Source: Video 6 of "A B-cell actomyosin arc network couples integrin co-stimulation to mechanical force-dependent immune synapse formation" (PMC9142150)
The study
The authors use super-resolution imaging of mouse B cells to study the actin cytoskeleton and myosin at the immune synapse, the contact a B cell makes with an antigen-bearing surface, and how engaging the integrin LFA-1 with its ligand ICAM-1 bears on it.

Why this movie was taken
It is part of the work on where myosin 2A, the motor protein, sits at the synapse. A living primary B cell from a mouse with GFP knocked in at the N-terminus of the myosin 2A heavy chain (M2A, green) also expresses Td-Tomato-F-Tractin, a reporter of F-actin (magenta). The cell is on glass coated with anti-IgM (stimulates the B-cell receptor) and ICAM-1; no drug is mentioned. TIRF-SIM views the contact with the glass. Panels, left to right: merge, F-Tractin alone, M2A alone. Images were taken every 3 s for 300 s; the printed clock runs 00:00 to 05:00 (min:s). The file repeats images, with about 102 distinct among 302 frames. Scale bar 5 µm.

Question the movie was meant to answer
How are myosin 2A and F-actin distributed relative to each other across the contact, and how do both behave over time?

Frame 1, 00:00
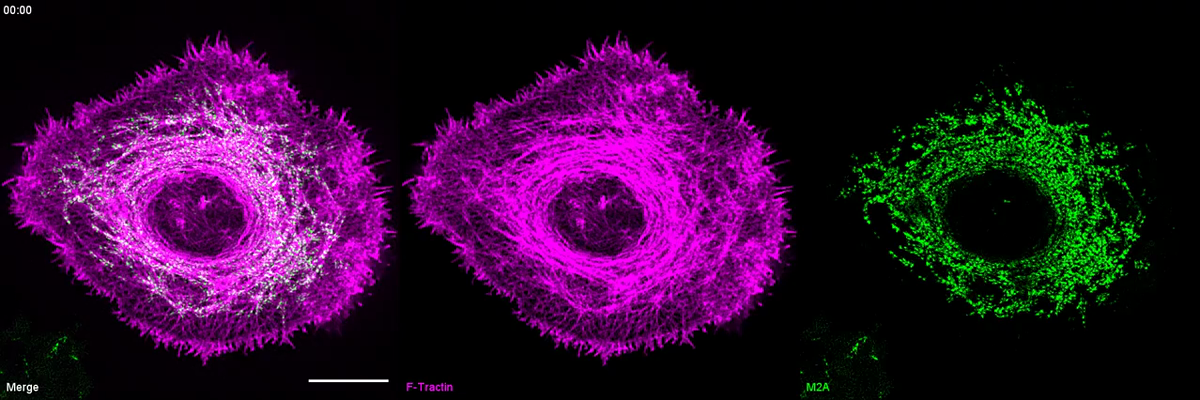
The B cell has already spread on anti-IgM and ICAM-1 and built a synapse with three concentric actin zones, so the movie opens on an established contact. B-cell receptor signalling drives actin assembly, and LFA-1 bound to ICAM-1 anchors the cell and promotes further actin organisation. In T-cell synapses, Arp2/3 builds a branched outer network that flows inward, while formins at the edge make linear filaments that myosin 2A bends and gathers into concentric arcs; those arcs help sweep receptor clusters toward the centre. The movie tests whether myosin occupies a matching zone here.

F-Tractin reports a peripheral meshwork fringed with short spikes, probably filopodia-like bundles, then a dense ring of roughly circumferential arcs, then a centre about 6 µm wide with sparser actin. Myosin 2A is concentrated on the arcs as closely spaced puncta, probably bipolar filaments whose tagged heads lie at both ends. It is nearly absent from the outer meshwork and the centre. Toward the outside of the ring the puncta form looser strings, while nearer the centre they line up in tighter rows, as expected if arcs compact as they move inward. One frame cannot show that flow, or whether myosin drives it.

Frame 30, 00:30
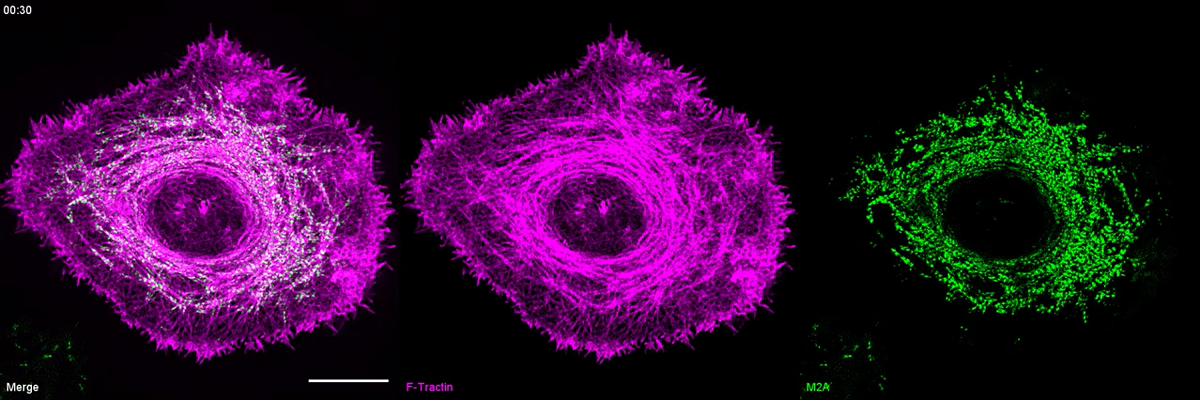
The synapse is holding its architecture while actin and myosin flow through it together. F-Tractin arcs and the M2A puncta on them move toward the centre at about 4 nm/s, roughly 0.1 µm in this half-minute, on nearly every side but slowest on the inner side facing the cell's pointed end. Both move at the same speed, so myosin travels with the arcs, either pulling them or being carried. The inner border hardly shifts, so arriving arcs are probably disassembled there about as fast as they come.

In the surrounding meshwork, F-Tractin patches brighten, fade and change shape within seconds, and individual edge spikes come and go. This fits continual assembly, probably Arp2/3-driven, balanced by disassembly. On the flank facing away from the pointed end, the meshwork thins in places and curved bundles stand out, either young arcs being gathered or existing ones unmasked.

A few M2A puncta now appear outside the ring. On the side flank that lacks actin patches, faint ones emerge from about 00:20, roughly 1 µm inside the edge and with no trail from the ring, so they are probably newly assembling filaments.

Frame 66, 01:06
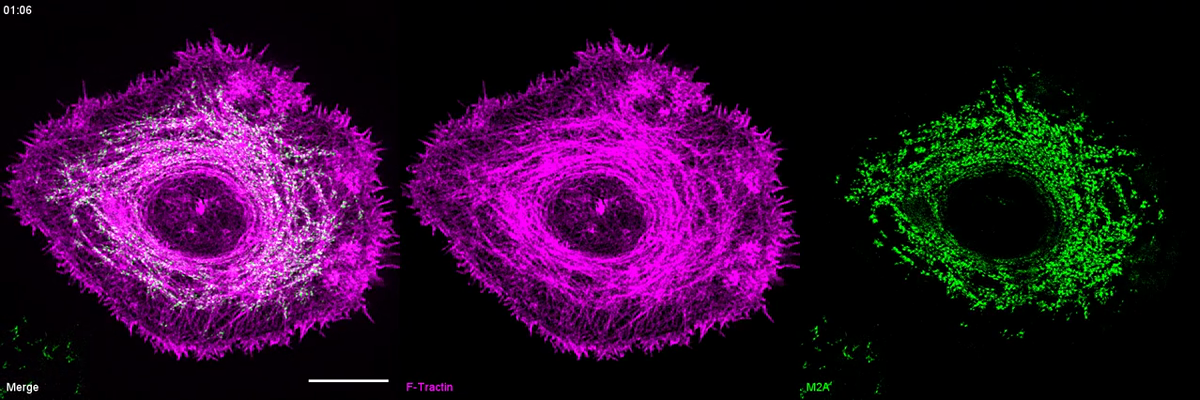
Myosin 2A is appearing outside the main arc zone and moving inward from where it arises. On the side flank without actin patches, the faint puncta of 00:30 become several small clusters by 01:06, brightening as they leave the edge. On the flank facing away from the pointed end, another punctum emerges at about 00:36, some 1.7 µm inside the edge, and grows into a cluster. Neither leaves a trail from the ring, so they probably mark new bipolar filaments assembling on peripheral actin, although myosin entering the thin TIRF layer could look similar.

The second cluster moves about 0.3 µm toward the centre in 30 s, roughly 10 nm/s, while the arcs of the ring move at 3 to 4 nm/s. Actin that flows faster outside than inside should pile up where it slows, which is one way arcs could become compacted. Just inside this cluster, myosin strings and F-Tractin arcs separate into clearer curved strands, consistent with filaments being gathered into bundles.

Toward the pointed end, F-Tractin densifies beside the ring in a pocket where myosin stays weak, so actin density alone does not set how much myosin is present. The centre remains myosin-poor.

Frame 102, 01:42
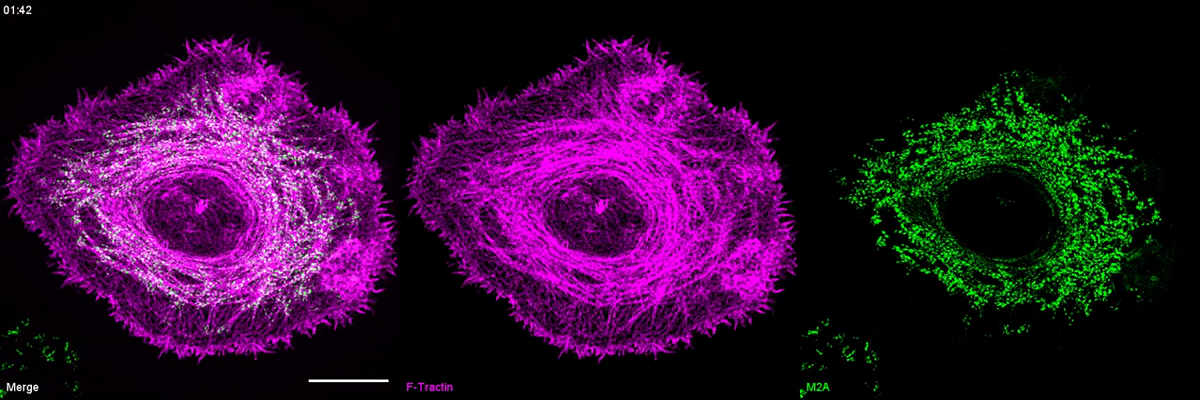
The outer meshwork is remodelling in local bursts while myosin clusters keep travelling inward through it. On the flank facing away from the pointed end, F-Tractin intensifies just inside the edge between about 01:12 and 01:24, rounds into a patch roughly 3 µm across by 01:30, then becomes less even, with a dimmer middle, by 01:42. This probably reflects a burst of branched assembly, perhaps Arp2/3-driven, although membrane pressing closer to the glass would also brighten it. Myosin 2A gains little in the patch, so it is not simply recruited wherever F-actin is dense.

Beside it, the outermost myosin cluster sits on a thin actin strand and advances another 0.3 µm in 36 s, the same pace as before. On the patch-free side flank the clusters also move toward the ring, gaining puncta as they go, and a fresh faint punctum appears nearer the edge by 01:30. This is sustained centripetal transport, but it cannot say whether myosin pulls or is carried.

Toward the pointed end, a sparse gap opens between the dense ring and a curved outer bundle, consistent with peripheral filaments gathering into arcs or with local meshwork loss. The centre stays myosin-poor.

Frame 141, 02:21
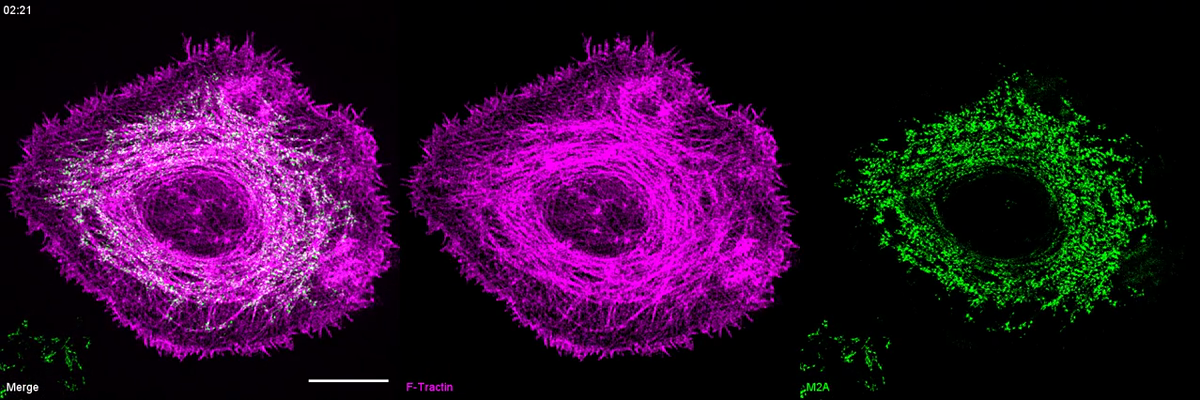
Myosin clusters in the outer meshwork are being linked into young arcs. On the patch-free side flank, a thin curved actin bundle joins the travelling clusters between about 02:00 and 02:21 and gathers more puncta along its length. On the flank facing away from the pointed end, a short beaded M2A string appears on a thin bundle by about 02:06, running roughly parallel to the edge. The outermost cluster there advances another 0.4 µm in these 39 s before meeting the looping strands next to the ring, while the arcs of the ring itself move at only about 2 nm/s, half their opening speed.

The actin patch beside these strands is rebuilt rather than lost. F-Tractin gathers into a rim around a dimmer middle by 01:54, fills in and stays bright through about 02:06, then loosens by 02:21. Repeated branched assembly and disassembly would explain this, although membrane moving relative to the glass remains possible. Myosin 2A still does not fill the patch, so its enrichment probably depends on filament organisation more than on actin density.

In the centre, a bright actin focus shrinks and dims without appreciable myosin arriving, consistent with local disassembly.

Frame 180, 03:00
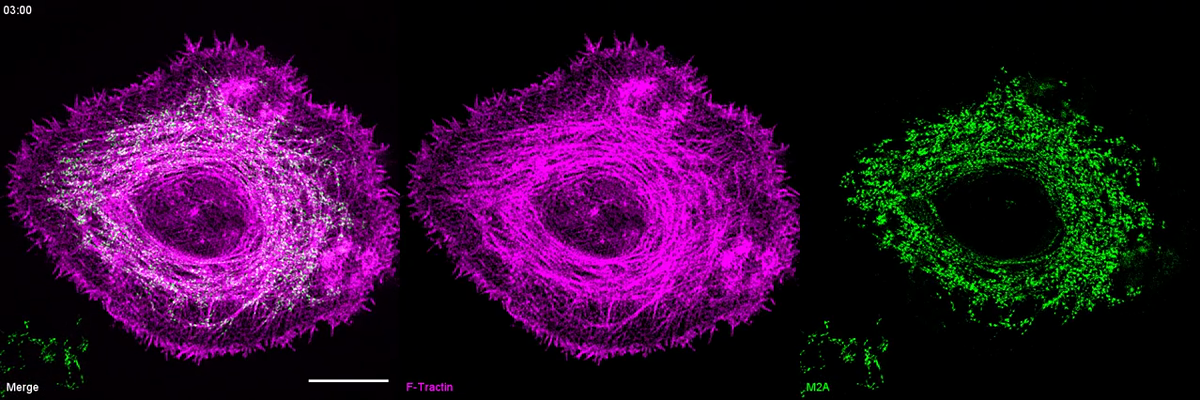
New myosin-bearing arcs are maturing in the outer meshwork as they flow inward. On the patch-free side flank, the linked clusters become a continuous curved string about 4 µm long by 03:00, lying on a single F-actin bundle. On the flank facing away from the pointed end, the beaded string of 02:21 lengthens to about 2 µm and moves roughly 0.3 µm toward the ring, near 6 nm/s. Both look like young arcs acquiring bipolar filaments, by local assembly or by capture, while being transported.

Actin patches keep cycling without gaining comparable strings. Facing away from the pointed end, F-Tractin condenses into a compact focus by 02:27, spreads by 02:45, then regathers. A second patch, on the other side flank, tightens into a bright focus by about 02:45 and loosens by 03:00. A faint M2A haze rises with it, perhaps unassembled myosin or cytoplasm nearer the glass, so membrane movement remains a plausible contributor.

The myosin-poor centre is lengthening toward the pointed end, where its border arcs have stopped moving inward, although arcs still arrive on the other sides. Within it, actin foci and a brief ring at about 02:42 come and go while myosin stays sparse.

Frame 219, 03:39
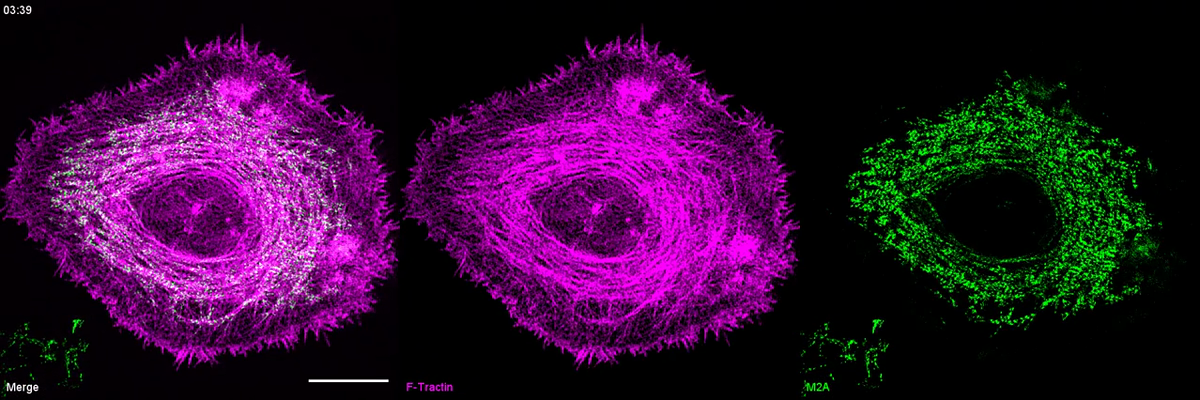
The actin patch on the flank facing away from the pointed end is consolidating beside the ring. Two F-Tractin foci are present there at 03:00. The outer one merges into diffuse meshwork by about 03:12, while the inner one becomes compact and stays bright through 03:39, so assembly probably now outpaces disassembly locally. M2A over this focus nearly doubles by about 03:12 and then levels off, but mainly as haze rather than an ordered row. Unassembled myosin or cytoplasm brought nearer the glass could explain this, so membrane movement remains a plausible contributor to the F-Tractin signal too.

The young arcs go on flowing. The nearby myosin string stays on its thin bundle and moves a further 0.2 µm toward the ring, and a smaller cluster outside it follows faster. On the patch-free side flank, the new arc also draws closer to the ring as fresh puncta appear behind it, nearer the edge, so arc formation there is repeating rather than a single event.

In the centre, the single actin focus enlarges after about 03:12 and is joined by smaller foci by 03:39, yet myosin remains scarce. Local actin assembly therefore continues there without building myosin-rich arcs.

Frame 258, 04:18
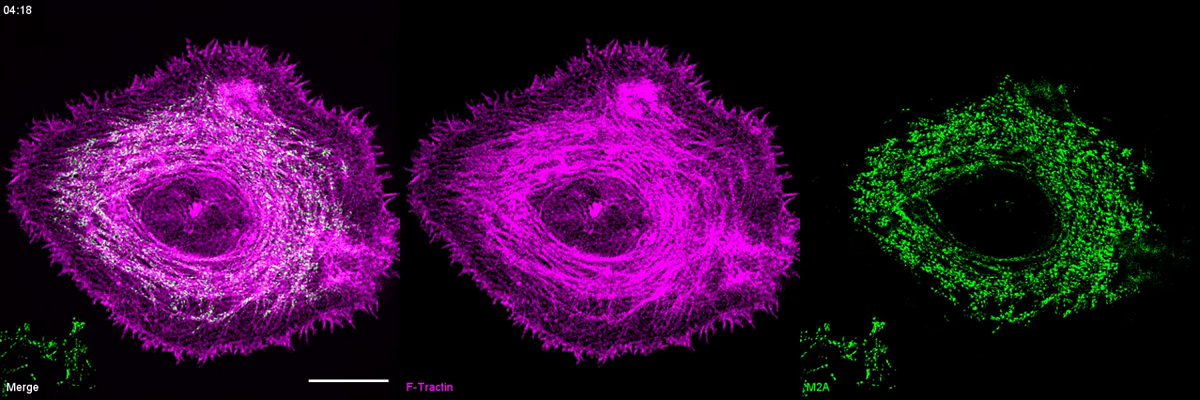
The actin patch on the flank facing away from the pointed end is dispersing in one place and reforming in another. The compact F-Tractin focus loosens by 03:45, stretches into a band reaching from the ring toward the edge by about 03:57, and is more diffuse by 04:18, while a second focus starts to brighten beside it, along the ring, from about 04:09. Its filaments are probably being disassembled as new assembly shifts position. Myosin 2A there remains mostly faint haze that spreads with the patch, so membrane or cytoplasm moving relative to the glass is still a plausible contributor.

The second peripheral patch follows its own timing: small dim gaps open inside it after about 04:03 and are closing again by 04:18. The two patches are therefore probably controlled locally rather than by a cell-wide pulse.

On the patch-free side flank, the new myosin arc keeps moving toward the ring at about 5 nm/s, narrowing the gap between them, with younger puncta trailing behind. In the centre, the smaller actin foci are gone by about 04:06 while the main one persists and brightens, still without building up myosin. Myosin-decorated arcs outlast all this turnover because new ones keep arriving.

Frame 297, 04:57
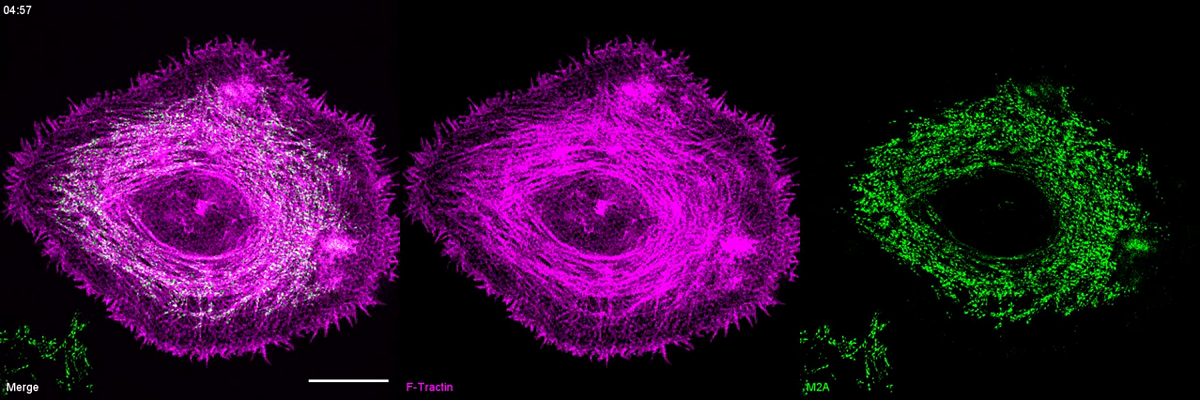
The actin patch facing away from the pointed end has entered another round of assembly. F-Tractin gathers into two foci by 04:24. The one farther along the ring peaks near 04:36 and fades after about 04:45, leaving a single bright focus at 04:57. M2A strengthens over both, following the fading focus up and down and roughly doubling over the survivor between 04:18 and 04:36, but as a smear rather than ordered puncta. Myosin may be joining the foci, yet membrane pressing closer to the glass would brighten both signals together, as seen here.

The second patch closes its dim gaps by about 04:24, then loosens, still on its own timing. In the centre, a small focus appears near 04:42 and is largely gone by 04:57 without myosin gathering there.

On the patch-free side flank, the arc assembled since about 02:00 has come close to the ring, after its clusters travelled more than 1 µm from near the edge. Across the five minutes, then, the zones outlast their filaments because arcs form outside, gain myosin and flow inward. Organised arcs are myosin 2A's preferred substrate here, but co-movement does not show whether its motor activity drives the flow.

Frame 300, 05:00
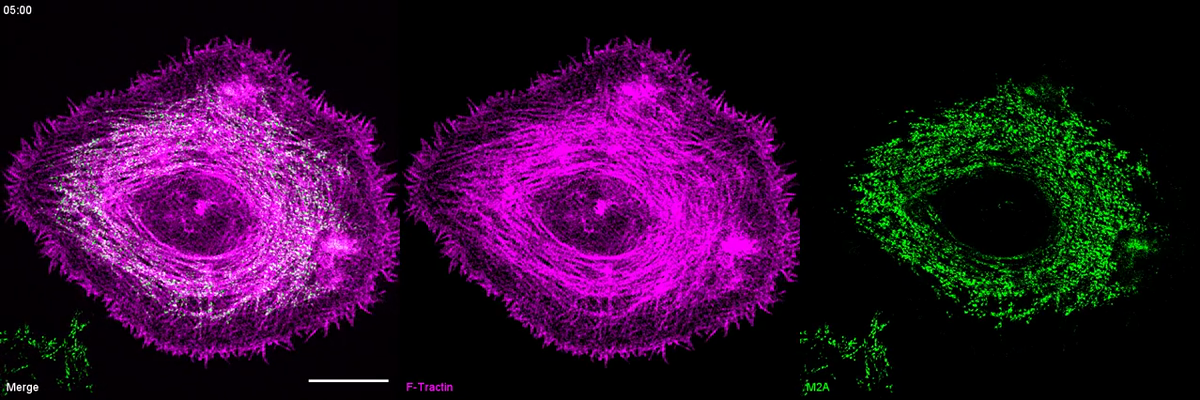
The synapse does not visibly change its organisation in this last 3 s step. The arc ring, its myosin 2A and the myosin-poor centre all keep their places, as expected if the zones are kept up by processes slower than a single sampling interval. Only fine structure differs: some edge spikes alter their shape or angle, probably through bending as well as growth and shrinkage.

The surviving actin patch facing away from the pointed end stays bright, with slightly looser margins. The M2A smear over it also persists without resolving into ordered puncta. That overlap has therefore lasted past one image, but this step cannot separate late myosin recruitment from membrane lying closer to the glass. The movie ends with myosin 2A still concentrated on the arcs, and whether it builds them would need a test such as inhibiting its motor activity.

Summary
A B cell on anti-IgM and ICAM-1 keeps up a zoned actin synapse by continual inward flow and renewal. From 00:00, F-Tractin shows an outer meshwork fringed with spikes, a ring of circumferential arcs and a sparser centre. Myosin 2A puncta, typically 0.28 µm apart and probably bipolar filaments, decorate the arcs. In other work, LFA-1 binding greatly increases formin-made arcs in B cells (PMC10705906), and in T cells arcs organised by myosin sweep receptor clusters inward (PMC5560663).

Here arcs and myosin flow toward the centre together, at about 4 nm/s early and 2 nm/s later, and faster in the outer meshwork. New myosin puncta arise about 1 µm inside the edge from 00:20, grow into clusters (01:06), link along one actin bundle (02:00 to 03:00) and approach the ring as a new arc (04:57). A second string does the same from 02:06. Actin patches in the meshwork repeatedly condense and disperse, each on its own timing, and foci come and go in the centre without recruiting much myosin.

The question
The movie answers both parts for this cell. At 00:00, 01:06, 03:00 and 04:57, about 97% of the cell's M2A signal lies in the arc zone. The outermost 2 µm holds about 3% and the centre under 1%, although they hold about 25 to 31% and 5 to 7% of the F-Tractin signal. Enrichment therefore follows filament organisation rather than actin amount.

Over time, myosin and actin move centripetally at matching speeds on nearly every side, which rules out stage drift. Tracked clusters cover 1 to 1.7 µm at 5 to 10 nm/s. The inner border holds except toward the pointed end, so arcs are probably disassembled there. Co-movement cannot show whether myosin pulls the arcs or is carried, so motor inhibition would be needed. Overall brightness is held constant between images, so only relative changes can be read.

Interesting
1. The myosin-poor centre lengthens by about 1 µm toward the cell's pointed end, going gradually from mildly oval (length to width 1.3) to pointed (1.5). The arcs bordering that side stop moving inward after about 01:42, while others keep flowing. Local adhesion may hold them, or arc tension may have become uneven. I am confident of the shape change and the stall, but not of the cause. Traction-force imaging, labelled LFA-1 and acute myosin inhibition would test this.

2. Peripheral actin patches cycle locally, and M2A haze rises and falls over two foci of one patch from about 04:12. They could be assembly bursts, membrane pressing on the glass, or protrusive patches like those reported at the B-cell synapse centre, which carry phosphorylated cortactin but not vinculin (PMC6599028). The cycling is clear, but its origin is not. A membrane marker, labelled Arp2/3, cortactin and vinculin, and Arp2/3 inhibition would separate these.

3. A probable neighbouring cell at the edge of the field shows M2A puncta without visible F-Tractin, and its M2A signal more than doubles by 05:00 as the puncta form clearer strings. Myosin may organise without the actin reporter, which would argue against a reporter artefact. I am moderately sure, since only a fragment is visible. Phalloidin staining of reporter-negative knock-in cells would test it.

